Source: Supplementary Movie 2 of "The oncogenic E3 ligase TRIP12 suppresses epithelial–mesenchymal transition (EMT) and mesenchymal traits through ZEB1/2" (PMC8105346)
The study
The authors lower TRIP12 with stable shRNAs in MCF10A, a human breast epithelial cell line, add TRIP12 back in some lines, and examine gene expression, cell shape and cell movement.

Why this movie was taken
It is one of four untracked scratch-wound movies comparing control and TRIP12-depleted cells, each carrying either the empty LHCX vector or LHCX-TRIP12. This one shows cells with shRNA shTRIP12-2 (6427–6447) and the empty vector, that is, depleted and without add-back. Cells were plated overnight in serum-free medium with additives, scratched vertically with a 10 µl pipette tip, washed and imaged live. Single greyscale transmitted-light panel, no fluorescent marker, 10X magnification. The methods give one image every 0.5 h; no clock is printed. Scale bar (bottom right) 100 µm. The cell-free band in the first frame is the wound.

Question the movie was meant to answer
How do cells depleted of TRIP12 behave and move, individually and as a group, after a scratch wound?

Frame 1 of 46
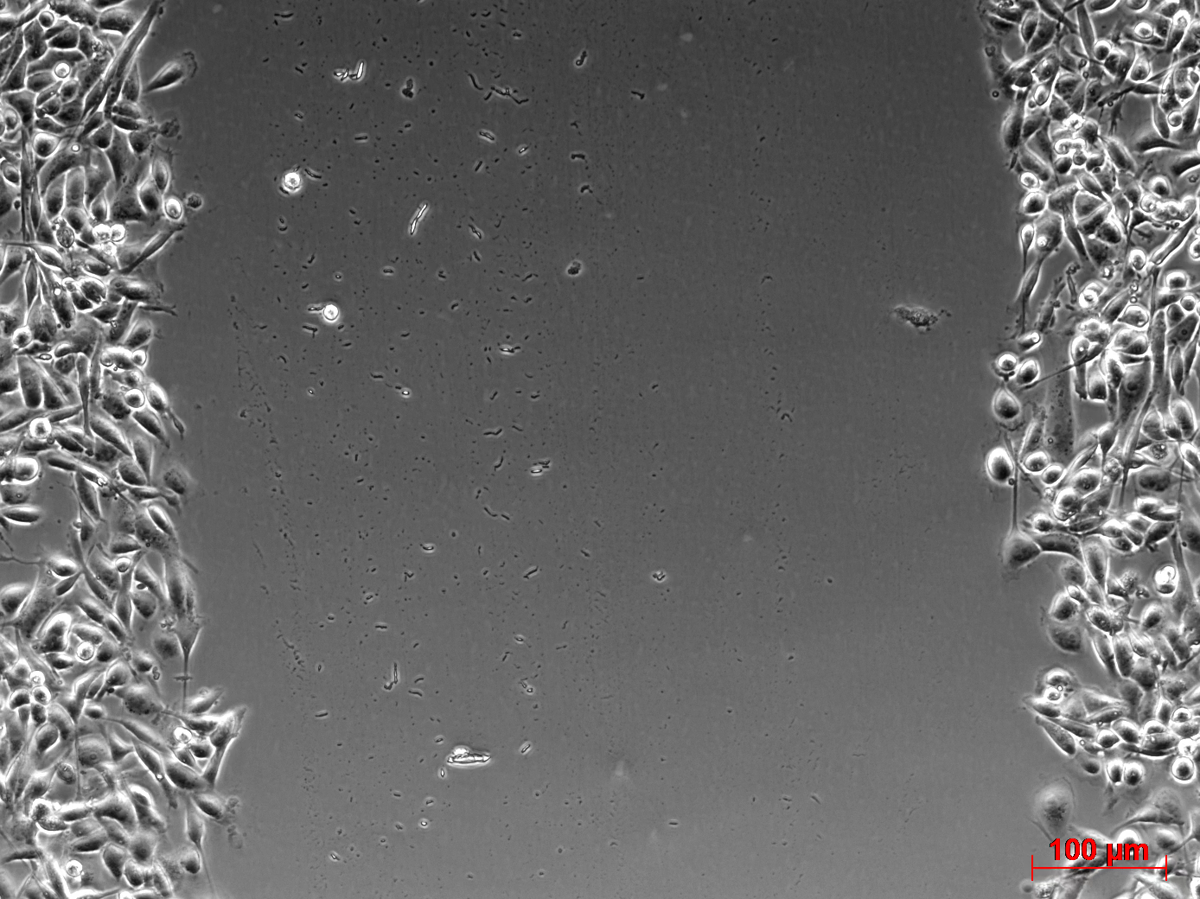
These are MCF10A human breast epithelial cells, depleted of the E3 ubiquitin ligase TRIP12 and facing a fresh scratch. In other work, MCF10A cells at high density form a cobblestone sheet held together by E-cadherin junctions. When such a sheet is cut, edge cells lose contact on one side, extend Rac-driven lamellipodia into the gap and pull on followers through those junctions, so the sheet tends to advance as a unit. TRIP12 tags proteins with ubiquitin, often for destruction, so losing it could shift the gene expression that sets cell shape and adhesion. The experiment asks whether these cells still close a wound together or move as individuals.

At this moment the wound, roughly 600 µm across, holds no spread cells, only scrape remnants and a few rounded, probably detached cells. The flanking populations are dense but poorly knit: many cells are spindle- or teardrop-shaped with long thin processes, and bare substrate shows between neighbours. Few cells at the margin have a broad lamellipodium, and several on one side are rounded, perhaps from the scrape. The elongated, loosely packed shapes suggest weakened cohesion or a mesenchymal-like state, but without the control, plating and serum-free conditions could also contribute.

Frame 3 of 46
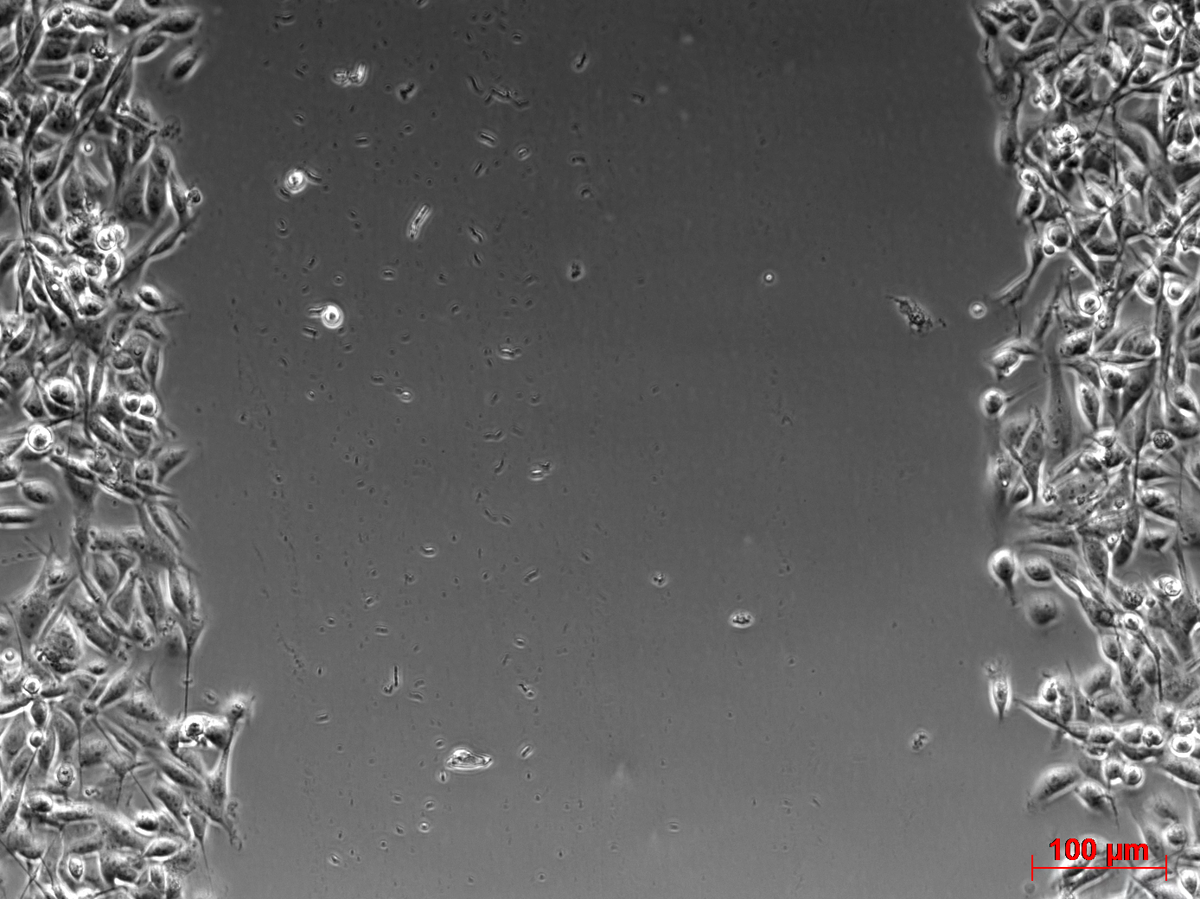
Over this hour the cells mostly recover and re-attach, with little net closure. On the more damaged margin, several rounded edge cells flatten and send out processes, darkening in phase contrast as they thin. This fits integrin adhesions and cortical actin being rebuilt after the scrape, and it supports the earlier suspicion that part of the rounding was injury.

Recovery does not produce a continuous leading edge. One elongated margin cell stretches a narrow process obliquely into the wound, while a nearby edge cell stays rounded. Farther along, a spindle-shaped cell now sits just outside the margin, apparently separate from its neighbours. Behind them, cells change shape and neighbours within half an hour, so motility is active but not yet channelled into the gap. The opposite margin has barely advanced.

The uneven response suggests weak mechanical coupling, though an early lag is common in scratch assays, so it cannot yet be assigned to TRIP12 loss. The rounded cells in the wound have not spread, consistent with their being detached or dying.

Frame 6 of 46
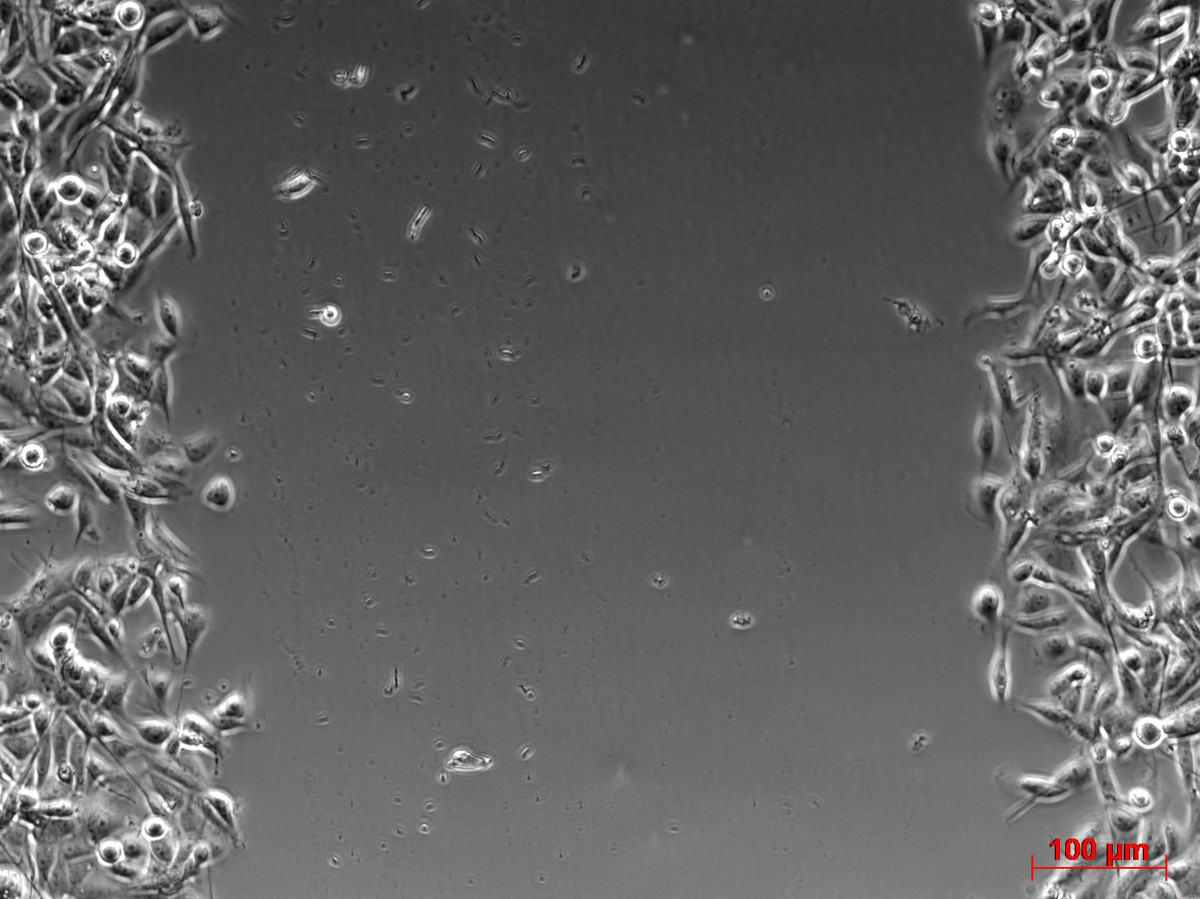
The depleted cells now make individual excursions into the wound, while the margins as a whole barely advance. On one side, a cell appears at the edge, then sits just beyond it half an hour later with no obvious link to its neighbours, having moved roughly 20 µm. Opposite, the cell with the oblique process still probes the gap, but several nearby edge cells stretch along the margin instead. The cells are therefore motile without sharing a direction, probably because weak junctions transmit little pulling force or polarity from cell to cell. Gaps opening and closing behind the edge fit this loose coupling, although serum-free plating remains an alternative.

One earlier reading needs correcting: a rounded cell within the wound has flattened into a spindle, so it was viable and could rebuild adhesions alone; its neighbour remains round. Numerous bright, rounded cells in the flanks could be dividing, loosely attached or dying, which these frames cannot resolve.

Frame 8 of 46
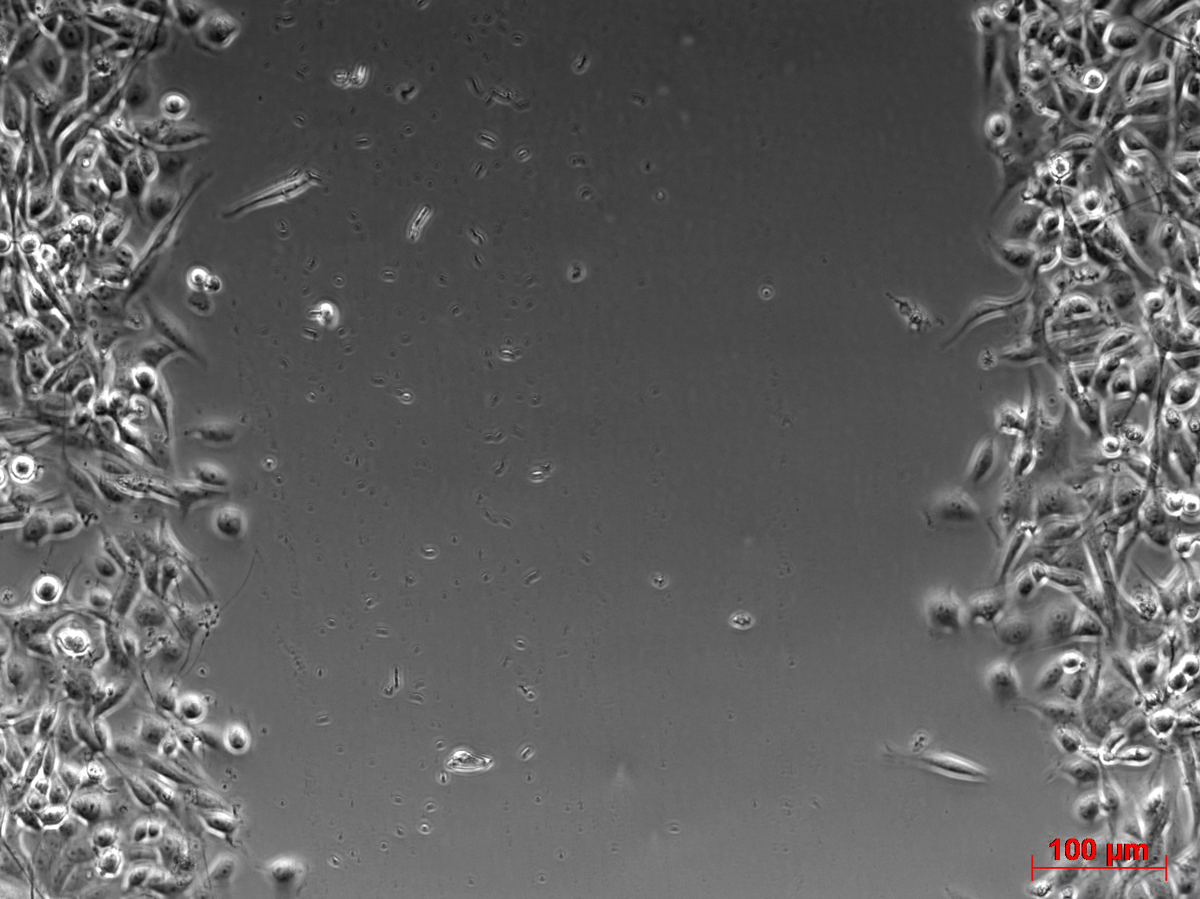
The depleted cells now break away from the edge singly, and they crawl quickly. The clearest case is a forked edge cell that became a spindle within half an hour. After an hour it lies fully separate in the wound, with a fine process leading, having moved roughly 70 µm. It appears to drag no follower, so whatever junctions held it gave way easily. This strengthens the case for weak coupling, though attribution to TRIP12 loss still needs the control.

Higher on that margin, several edge cells move out about 20–30 µm side by side. One rounded cell darkens as it spreads, but gaps persist between them, so they look like parallel individuals rather than a sheet. Opposite, cells step out here and there while others shift along the edge.

The isolated spindle in the wound roughly doubles in length, yet extends toward the nearer margin, so it can polarise without neighbours but is not guided into open space. A cluster of rounded cells newly beyond the edge could be dividing, blebbing or detaching.

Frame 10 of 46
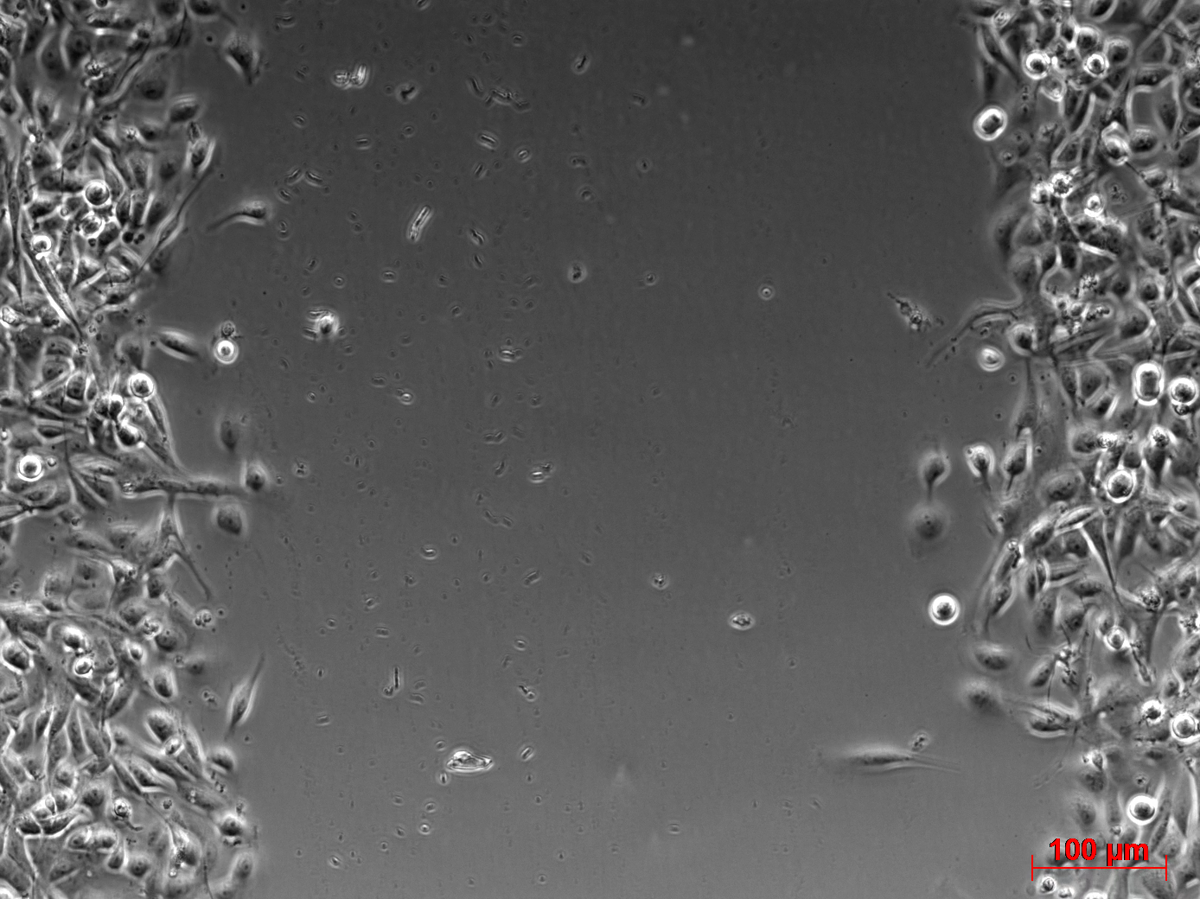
The depleted cells keep invading one by one, and the fastest move without neighbours. The spindle that broke free earlier crawls about 50 µm farther into the wound. Its front is now broad and blurred, and its trailing processes thin out behind it, as expected when protrusion at the front is coupled to adhesion release at the rear. The isolated spindle opposite heads back toward its own margin, its long trailing end shortening, so these cells hold a polarity that is not set by the open space.

Contacts are not entirely absent: a pair beyond the edge is joined by a thin process, and one leading cell advances about 30 µm with an elongated cell close behind. These look like transient tethers rather than a sheet, and most of the margin barely moves.

A well-spread edge cell rounds into a smooth, bright sphere within half an hour and remains round. Mitotic rounding is plausible, but no daughters appear, so detachment or death remains possible. A rounded cell on the opposite edge instead spreads into a spindle along the margin.

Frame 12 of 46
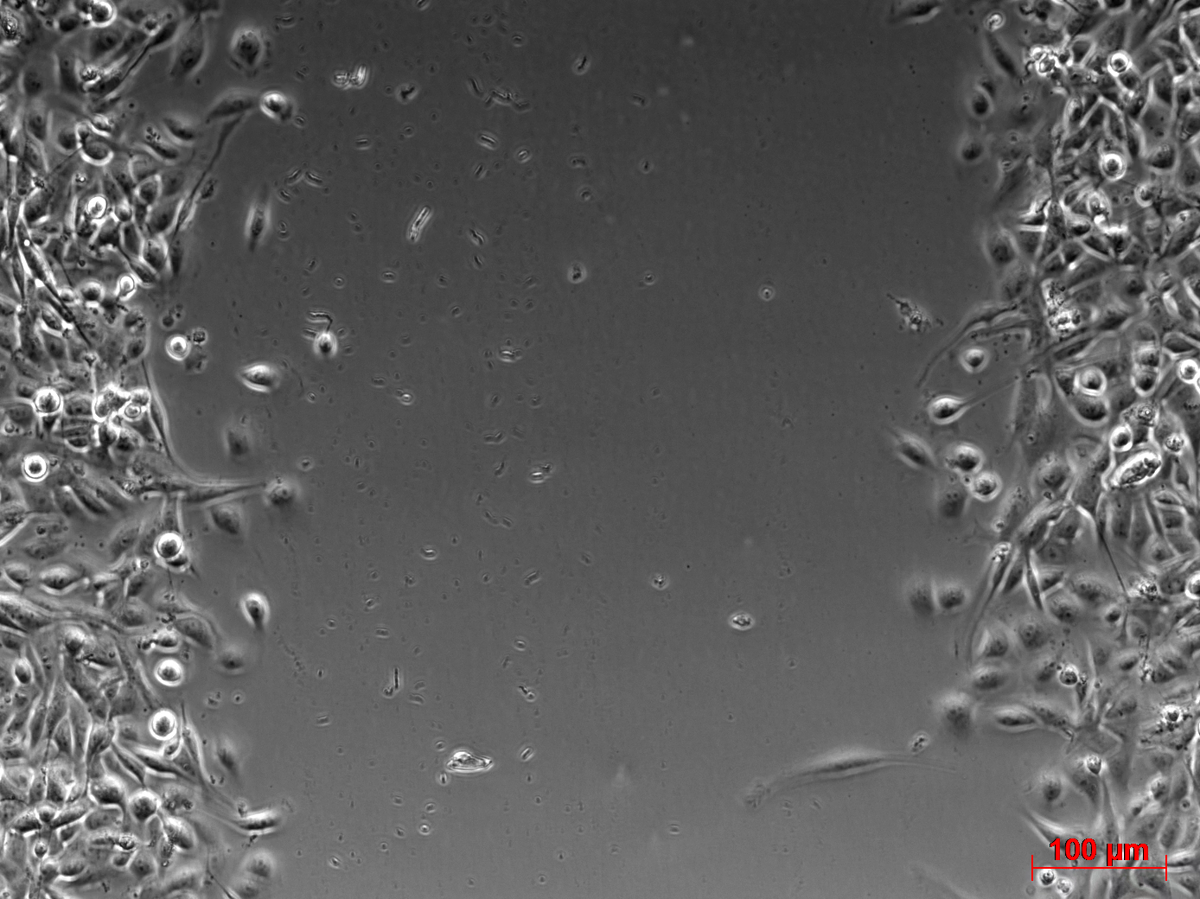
The depleted cells are dividing as well as migrating. Beside one margin, two rounded cells are replaced by pairs of smaller, spreading cells; the lower one stays spherical for half an hour before its pair appears. Mitosis followed by daughter respreading best explains this, so at least some of the smooth spheres I left open as possible dying cells were mitotic. New cells beyond the edge therefore need not all have crawled there.

Migration remains individual and poorly aligned. The leading spindle's front advances about 50 µm, while its body follows only about 20 µm and its rear stays attached, stretching the cell: protrusion now outpaces rear release. Opposite, one spindle passes a loosely held round cell and moves about 60 µm into the wound, while another crawls a similar distance along the margin and a third turns sideways. Some cohesion persists, however: a cell tips a strand still joined to the edge, whose smooth concave border probably reflects actomyosin tension between anchors.

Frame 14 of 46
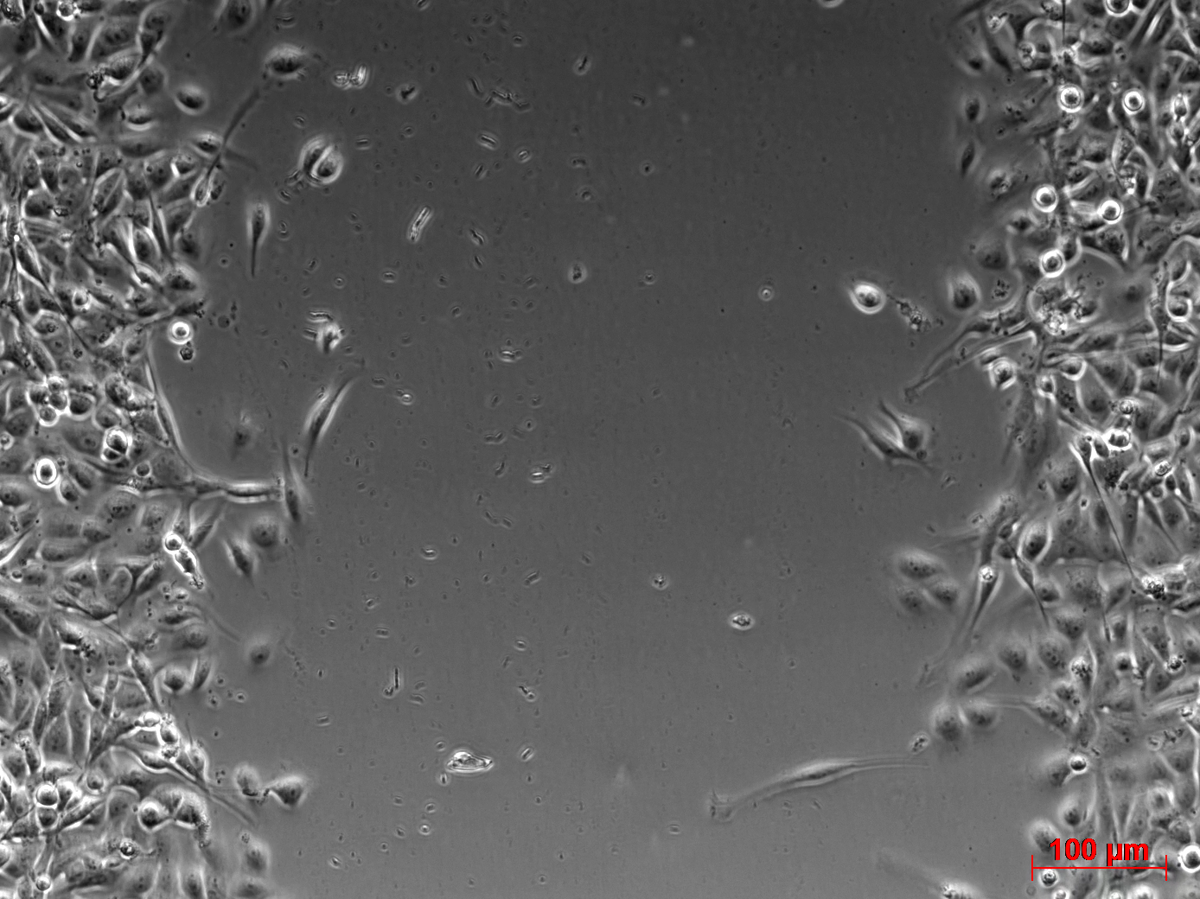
Contacts between the depleted cells form and break within half an hour, so small groups re-sort rather than advance as a sheet. On one side, several loose cells beyond the margin have rearranged: two now lie side by side, spreading with forked processes, while a rounded cell appears alone farther along. It may have come from that group, but the half-hour sampling leaves its identity uncertain. Opposite, a teardrop-shaped cell moves about 50 µm into the wound, then elongates obliquely along it, showing again that open space does not set a lasting direction. The smooth concave border persists while the cell at its strand's tip stretches sideways, so some tension-bearing contacts endure.

The lone leader's front advances about 25–30 µm, then pauses and broadens; its body and rear draw forward roughly 20 µm, consistent with delayed rear-adhesion release and contractility. Within the flank, a persistent sphere gives way to two smaller, spreading cells, supporting mitosis; another becomes lobed, leaving division or blebbing open.

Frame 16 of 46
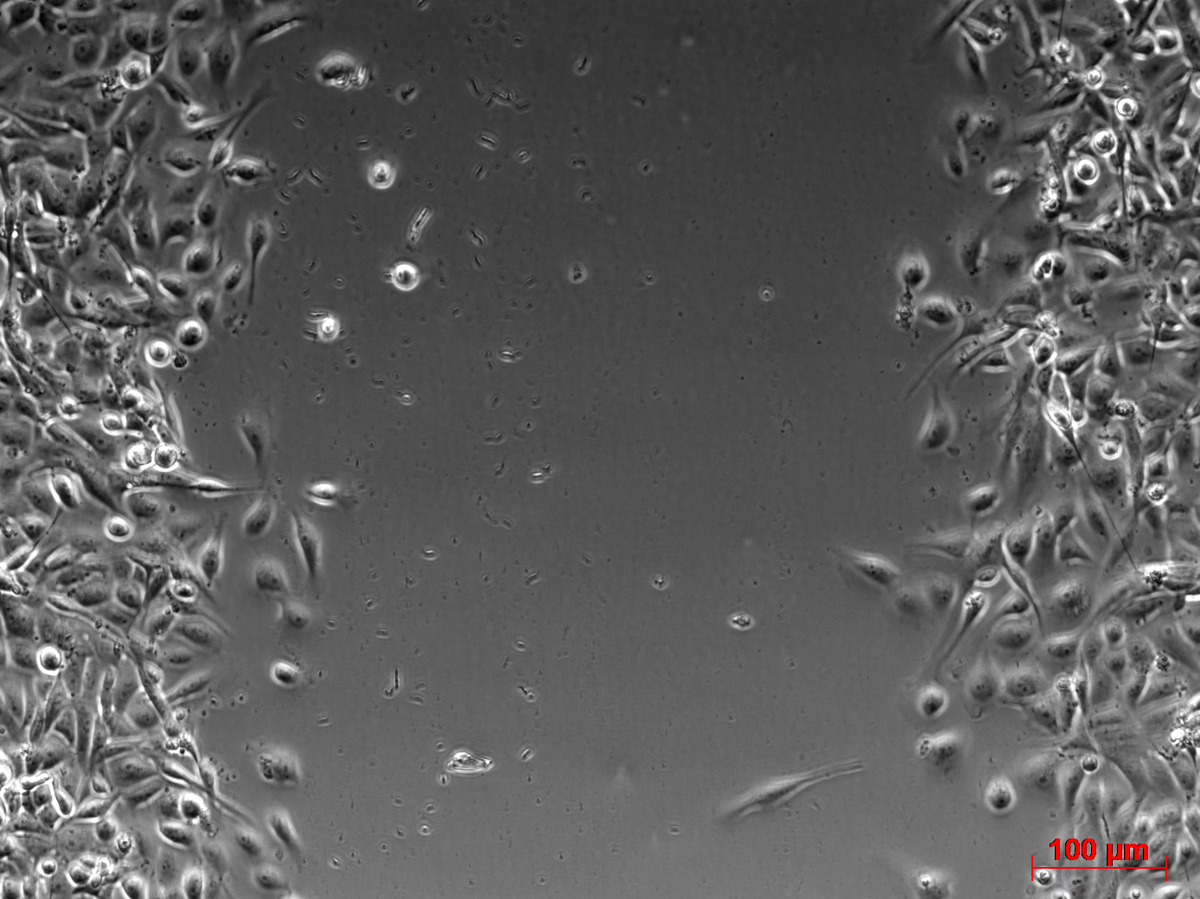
The depleted cells now turn over their attachments, to the substrate and to each other, without pushing the margin forward. The cell at the tip of the long strand pulls free and sits roughly 30 µm beyond it, while the strand stays anchored behind. That contact, which I had read as enduring, was therefore temporary.

Nearby, the oblique spindle disappears within half an hour and a bright, rounded cell appears close by, probably the same cell with its adhesions released. By the end two such spheres lie tens of micrometres farther out. Crawling, drifting or entering mitosis all remain possible, and their identities are uncertain.

On the opposite margin, a pair of cells in the wound separates and at least one withdraws toward the edge, while lower down another cell sends a process outward, so advances and retreats largely cancel.

The lone leader finishes its delayed step: its front holds still while its rear shortens about 45 µm and the body follows, as expected of myosin-driven rear retraction.

